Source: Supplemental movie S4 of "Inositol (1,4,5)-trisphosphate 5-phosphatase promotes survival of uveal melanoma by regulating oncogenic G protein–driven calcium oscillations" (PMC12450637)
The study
The authors examine INPP5A, an enzyme that degrades the calcium-releasing messenger IP3, in uveal melanoma cells driven by constitutively active GNAQ or GNA11, and measure calcium in single living cells.

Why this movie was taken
It belongs to a set comparing cell lines and treatments. The label says MP46 human uveal melanoma cells (GNAQ-Q209L) after 24 h with the GNAQ/11 inhibitor FR900359. This is not certain: the supplement has no file labelled S2 and two labelled S5, and by file order this could instead be S2, untreated MP41 cells (GNA11-Q209L). Cells are loaded with Oregon Green 488-BAPTA-1, a dye that brightens when cytoplasmic calcium rises; greyscale shows its fluorescence. Single widefield panel, 10X objective, room temperature. Images were collected every 10 s; about 181 distinct frames, many repeated in the file. No clock or scale bar is evident. Black borders contain no image.

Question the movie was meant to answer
How, if at all, does cytoplasmic calcium in individual cells change over time under this condition?

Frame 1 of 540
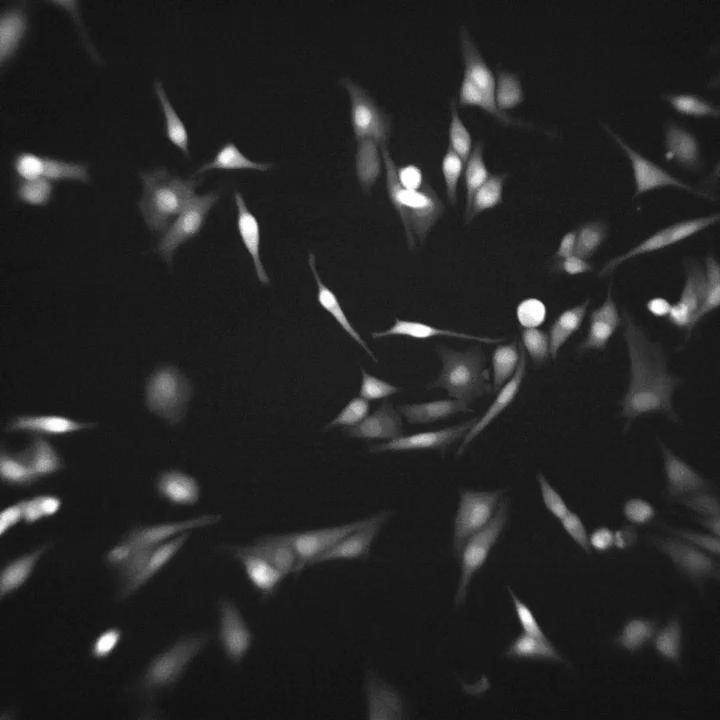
These uveal melanoma cells carry a mutant Gαq-family protein (GNAQ-Q209L, or GNA11-Q209L if the movie is mislabelled) that hydrolyses GTP poorly and so stays active. In such cells, Gαq/11 drives PLCβ to cleave PIP2 into diacylglycerol and IP3. IP3 opens its receptors on the ER and releases calcium, SERCA and plasma-membrane pumps clear it, and INPP5A ends the message by removing a phosphate from IP3. If these are MP46 cells after 24 h in FR900359, which holds Gαq/11 in its GDP-bound form, IP3 production should be low. The movie asks whether individual cells still produce calcium transients over about 30 minutes; sampling every 10 s could miss very brief ones.

The cells are now sparse and mostly attached, many spindle-shaped with long tapering processes, others broad and flat, so most look intact and retain dye. A few compact, rounded cells are far brighter, probably because they are thick and dye-rich; they could be dividing, detaching or dying, and high calcium is also possible. The brighter centre of many spread cells fits a thick nuclear region that the dye also fills. Because this dye is not ratiometric, differences between cells do not rank their resting calcium; only each cell's change over time will reveal signalling.

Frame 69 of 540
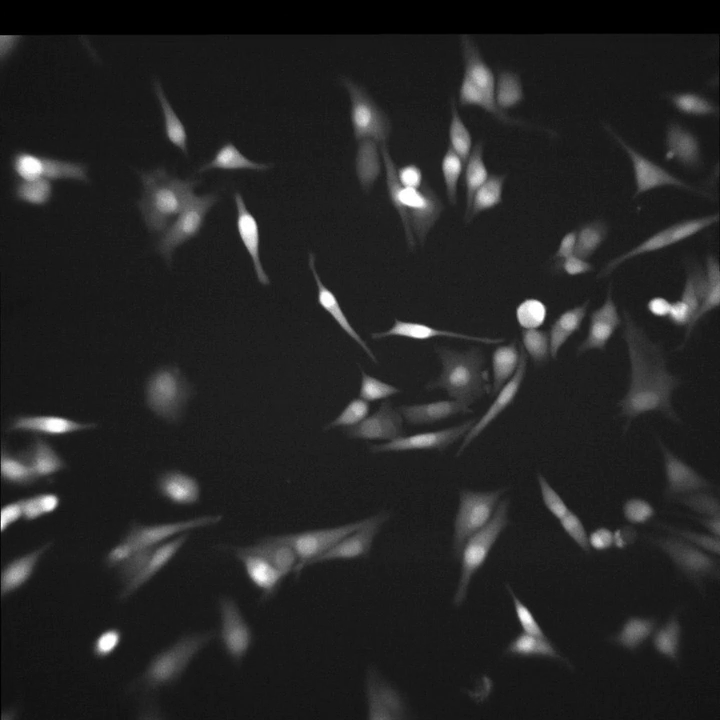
Calcium pulses begin in a few cells during these four minutes, while most hold cytoplasmic calcium steady with ER leak and calcium entry balanced by pumping. The smaller of two overlapping spread cells brightens by nearly a fifth at about two minutes. The cell at the end of the elongated lower cluster then rises by about a third at 2.7 minutes and falls most of the way back within 40 s. The lower of a stacked pair of elongated cells follows at about 3.2 minutes, with a slower decay, and the upper of two long cells beside the lower cluster is just starting to brighten. Each pulse fills the cell without changing its outline, and most neighbours do not join in.

A fast rise with a slower fall fits IP3 receptors opening together through calcium-induced release, then SERCA and plasma-membrane pumping; a burst of calcium entry would look alike. If these are FR900359-treated MP46 cells, some can still reach the release threshold with Gαq/11 held inactive; if they are untreated, constant IP3 production would explain it. The movie cannot tell which. Some bright rounded cells dim a little, probably through bleaching or dye loss, and none divides or detaches.

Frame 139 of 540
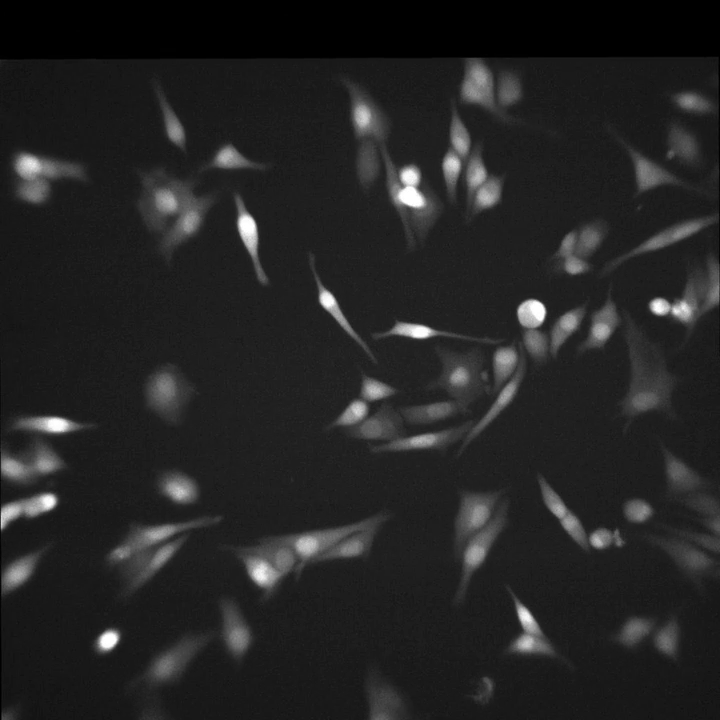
More cells now start to pulse: about nine raise cytoplasmic calcium in these four minutes. The upper of the two long cells beside the lower cluster peaks at 4 and again at 7.5 minutes, rising by about 40% each time and recovering in about a minute, so it can already refill its stores and re-fire. The upper cell of the stacked elongated pair fires about 100 s after its lower partner did. A large flat cell, a cell at the field's edge and the left cell of the cluster of three above the large round cell also rise and fall between 5 and 6 minutes.

At the tapered end of the central curved cluster, one cell stays raised from about 6 to 7 minutes, and its touching neighbour brightens as it fades. That order could mean that IP3 or a little calcium passes through a junction, or a released messenger triggers the neighbour; chance could also do it once. The staggered starts suggest that cells approach the release threshold at different rates.

Beside one small round cell, a faint round ghost fades away, leaving irregular fragments that were already there, and one of a bright pair near the edge becomes lumpy. Membrane breakdown and blebbing in dying cells would probably do this. The largest round cell shows a sharp internal boundary as it dims; overlap or uneven dye could make it, and it does not establish division.

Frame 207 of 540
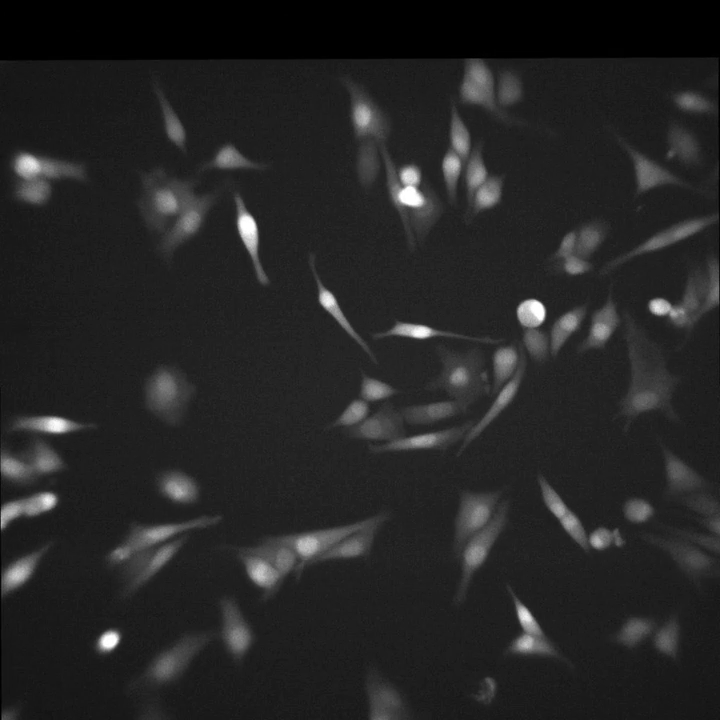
Calcium pulsing now spreads to about sixteen cells, and two early cells repeat. The end cell of the lower cluster fires again at 8 minutes, about 5.3 minutes after its first pulse, rising by over a third in 20 s. In the three-cell cluster above the large round cell, the upper cell makes the strongest transient so far at 9 minutes: its signal rises by nearly 80% within 10 s and decays over about a minute. Its left neighbour peaks about 40 s later as the upper cell fades. Near the small round cell, two touching elongated cells begin to take turns: one rises near 10.5 minutes, and its partner starts as it recovers. A lag of tens of seconds is too long for optical spill between overlapping cells and fits IP3 or calcium spreading slowly, a released messenger, or two independent pacemakers firing close together by chance.

The abrupt rise and exponential-looking fall fit regenerative release through IP3 receptors followed by pumping, though calcium entry remains possible. Many other cells only dim slowly, so excitability differs between cells in the same dish.

Near the edge, the lumpy partner of the bright pair fades to small fragments without recovering. That one-way loss strengthens the reading of a dying cell leaking dye. The large round cell keeps its internal boundary and does not divide.

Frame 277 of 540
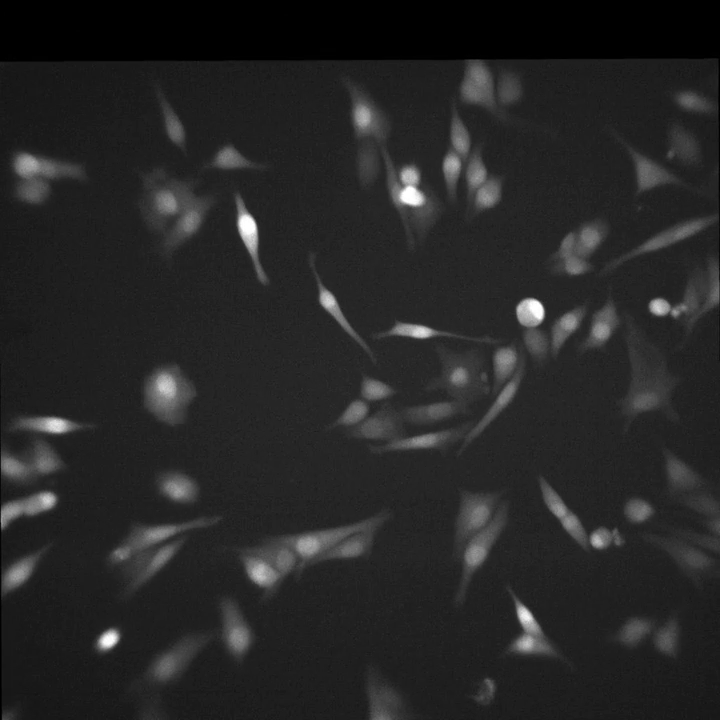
One broad, isolated cell now raises its cytoplasmic calcium for the first time, nearly doubling its signal. It stays level until about 15.2 minutes, then brightens across its whole body in 10–20 s and is still high. Its outline barely changes, so rounding up is an unlikely cause. The central nuclear region brightens too, as expected if calcium enters through nuclear pores. With no touching neighbour, the cell probably triggers itself, through IP3 receptors opening and amplifying their own release or through a burst of calcium entry.

It joins an active population: about nineteen cells pulse in this interval. The upper long cell beside the lower cluster fires at 11.7 and 15 minutes, the end cell of that cluster at 14.2, and the upper cell of the three-cell cluster again at 14.5, almost as strongly as before. Just before that last pulse, the lowest cell of the three peaks. At the tapered end of the central cluster the same two neighbours fire in the same order, about 30 s apart. Repetition makes local coupling more likely than one coincidence, but the field as a whole is not synchronised.

If these cells are treated, FR900359 has not silenced calcium release in many of them, though residual Gαq/11 activity need not be the source. The dying cell's remnant near the edge stays as small fragments.

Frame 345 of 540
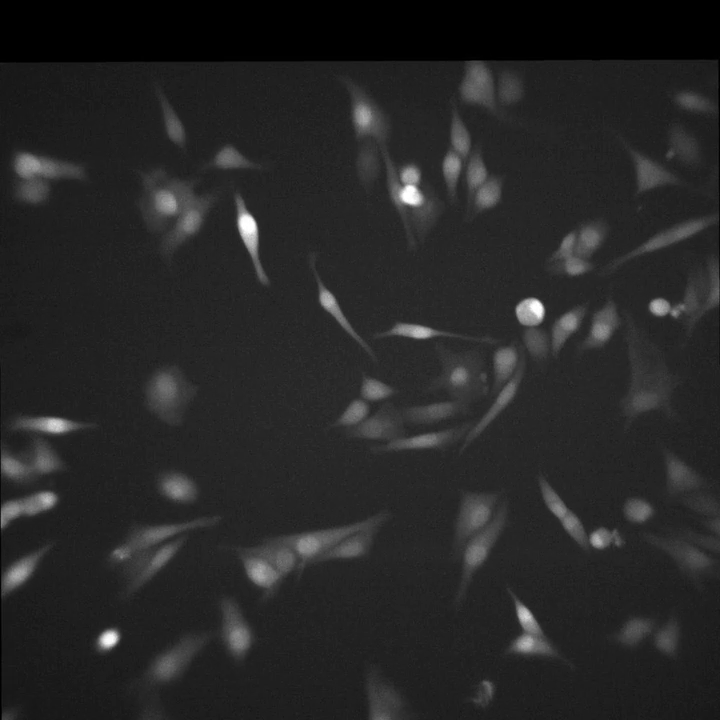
The broad, isolated cell now completes its calcium transient, which lasts about a minute above half height. It is near its earlier level by about 16.3 minutes and stays there. Recovery without shrinkage or dye-emptying shows that its membrane is intact and argues against a dying cell's calcium overload. SERCA and plasma-membrane pumps probably clear the calcium once the release channels or entry pathway close; loss of IP3, through INPP5A or IP3 kinases, could help end release, but so could calcium's own inhibition of IP3 receptors.

The large round cell, which had only dimmed, also signals: it brightens within about 10 s at 16 minutes, holds a plateau for some 80 s, then falls back. A cell that makes and ends such a rise is probably alive, so roundness alone does not mark the dying cells here. Its brightest part is clipped, so the true rise is larger than the fifth it shows. The dimmer part beside the internal boundary brightens, and the cell does not divide.

About nineteen cells pulse in these four minutes. The upper long cell beside the lower cluster adds another pulse about three minutes after its last, and the upper cell of the three-cell cluster fires a third time near 18 minutes. Repeats every few minutes in so many cells mean oscillation, not isolated accidents.

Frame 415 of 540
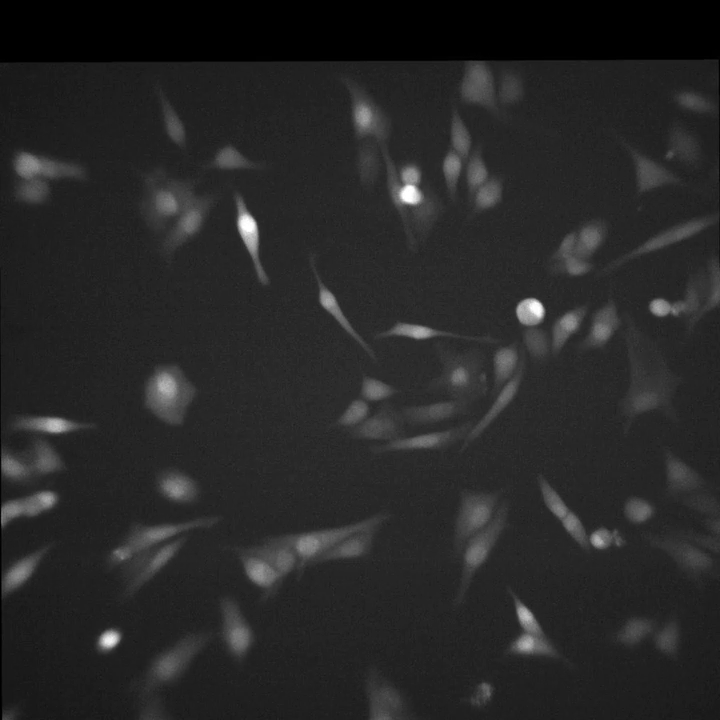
The broad, isolated cell raises its calcium again, 7.3 minutes after its first onset. It stays at baseline until about 22.5 minutes, then brightens across its cell body and nuclear region within 10–20 s without rounding up. During the pause, SERCA probably refills the ER and IP3 receptors regain sensitivity; a slow rise in IP3 or intermittent calcium entry could also set the delay.

The end cell of the lower cluster fires its fourth pulse at 20.3 minutes, half as bright again as its baseline and over within about 40 s. Its pulses have come 5.3 to 6.2 minutes apart, a fairly steady rhythm. A cell in the same cluster pulses on its own timing about 70 s later, so sharing a cluster does not force cells to fire together. The upper long cell nearby fires at 20.7 and 22.8 minutes, with gaps of two to four minutes throughout. Each cell thus keeps its own period, as expected if period reflects IP3 level, receptor number and store refilling in that cell.

About twenty cells pulse in this interval, many for the third time or more, while a similar number or more remain quiet to 23 minutes. If FR900359 is present, residual Gαq/11 activity or another source still supports widespread oscillation.

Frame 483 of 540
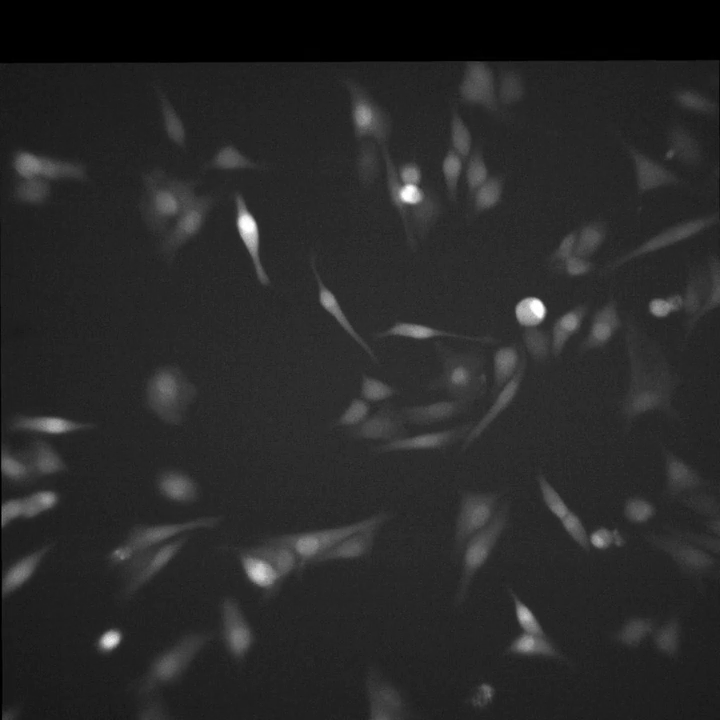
The broad, isolated cell ends its second calcium pulse much as it ended its first: it is high for about a minute in all, drops sharply, is near baseline by about 23.7 minutes and stays quiet for the next three. The matching recovery shows that its clearance machinery, probably SERCA and plasma-membrane pumps, still works.

The large round cell repeats its earlier behaviour at 25.7 minutes, brightening within about 10–20 s and staying high to the end of the interval, roughly ten minutes after its first pulse. Its renewed rise shows that it still holds dye and releases or admits calcium. The end cell of the lower cluster begins its fifth pulse in the last 10–20 s, about 6.5 minutes after its fourth, so its rhythm persists.

More than fifteen cells pulse in these four minutes, including the upper long cell at 25.8 minutes and one of the overlapping spread cells near 24. Many later pulses are smaller than the same cell's early ones. Emptier stores or weaker release could do this, but so could dye loss, because every cell's signal keeps falling and small changes become harder to see.

Near the edge, the surviving round cell of the bright pair dims and the fragments beside it look like blebs. It shows no recovery, so it may also be losing dye.

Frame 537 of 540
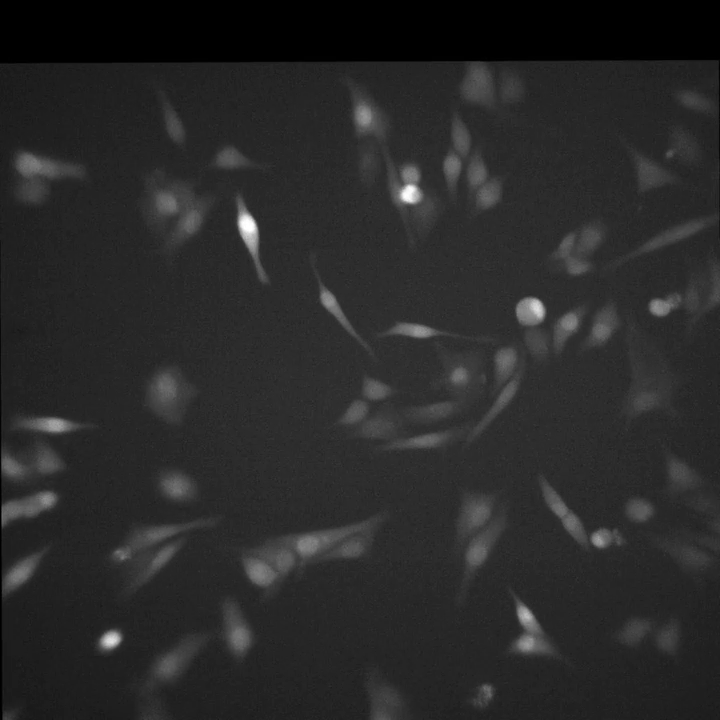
The broad, isolated cell fires a third calcium pulse, showing that it can refill and retrigger repeatedly. It brightens at 27.5 minutes, stays high for about a minute with a dip and a second peak, then returns to baseline without changing shape. This onset comes 5 minutes after the second, against 7.3 between the first two. In other cell types, calcium spikes come at random intervals because single release channels open by chance (PMC2917103); three pulses cannot show whether that applies here, and intermittent calcium entry remains possible.

The end cell of the lower cluster finishes its fifth pulse within about 30 s. The large round cell falls from its second plateau by about 27.2 minutes. The upper long cell beside the lower cluster fires its ninth pulse near 28.3 minutes, and the upper cell of the three-cell cluster rises again at about the same time. Calcium oscillation therefore continues to the end, with each cell on its own schedule.

Over 30 minutes, roughly half of the cells signal at least once and about a quarter do so three times or more, while the rest only dim. If FR900359 is present, it leaves much calcium signalling intact, but without a matched control the source and any reduction remain unknown. The large round cell keeps its internal boundary and shows no division.

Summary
In these melanoma cells, mutant Gαq/11 normally drives PLCβ to make IP3, which opens ER calcium channels. Pumps clear the calcium, and INPP5A degrades IP3. If the label is right, FR900359 has held Gαq/11 inactive for 24 h.

Calcium pulses occurred in roughly half of the cells: 30 to 36 of about 75, depending on how small a rise counts. Sixteen to twenty cells pulsed three times or more, typically two to six minutes apart. Activity grew from about three cells in the first four minutes to about twenty per interval later. The end cell of the lower cluster fired at 2.7, 8.0, 14.2, 20.3 and 26.8 minutes; a long cell beside that cluster fired nine times. A broad, isolated cell pulsed from 15.2, 22.5 and 27.5 minutes, and the large round cell from 16 and 25.7. Release through IP3 receptors followed by pumping would explain these pulses, as would bursts of calcium entry. The other cells only dimmed, most losing over half their signal while the medium brightened, which fits dye leaving cells together with bleaching. One round cell became lumpy and broke into faint fragments, probably dying.

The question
The movie answers the question for this condition. Cytoplasmic calcium oscillates in about half of the cells, as discrete, reversible pulses with no field-wide synchrony, and shows no clear pulse in the rest. Frames 48, 144 and 483 catch the lower cluster's end cell firing. Frames 162–174 show the upper cell of the three-cell cluster firing before its neighbour. Frames 277 and 415 show the broad cell raised, and frame 291 the large round cell.

It cannot show whether FR900359 reduced signalling, because its identity is uncertain and no matched control is included. By the same stricter count, about 40% of cells pulse here, against about 75% in the study's untreated MP46 movie and under 10% in its shorter OCM-1A movie, whose cells carry mutant BRAF instead. Partial inhibition would fit, but so would a different untreated line such as MP41. FR900359 blocks the oncogenic Gq/11 mutants reported in uveal melanoma (PMC7948511), so such widespread firing under treatment would need a remaining source of release. The movie does not measure IP3 or INPP5A, the dye gives no absolute calcium level, and pulses shorter than 10 s may have been missed.

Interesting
Touching cells often fire in sequence. In six pairs the usual delay between their pulses was about 47 s, half of what shuffled timing gives. At the tapered end of the central cluster, the same cell led its neighbour repeatedly. Slow passage of IP3 through gap junctions, or a released messenger, could do this. I am moderately sure of the timing, but not of the cause, because the pairs were chosen by eye. Gap-junction block, or uncaging IP3 in one cell, would test it.

Each cell keeps its own period, and many never fire. They may differ in IP3, store filling, receptor number or INPP5A. In other work, losing INPP5A raises cytosolic calcium in GNAQ/11-mutant cells (PMC10965444). I am confident of the differences. INPP5A staining of the same cells, IP3-receptor block and calcium-free medium would test the causes.

One bright spindle-shaped cell, lying alone, loses only about a fifth of its signal while most cells lose over half. It does not brighten once the rising background is removed. Better dye retention or a slow calcium rise could explain this, and its clipped centre makes me cautious. A ratiometric dye would separate them.

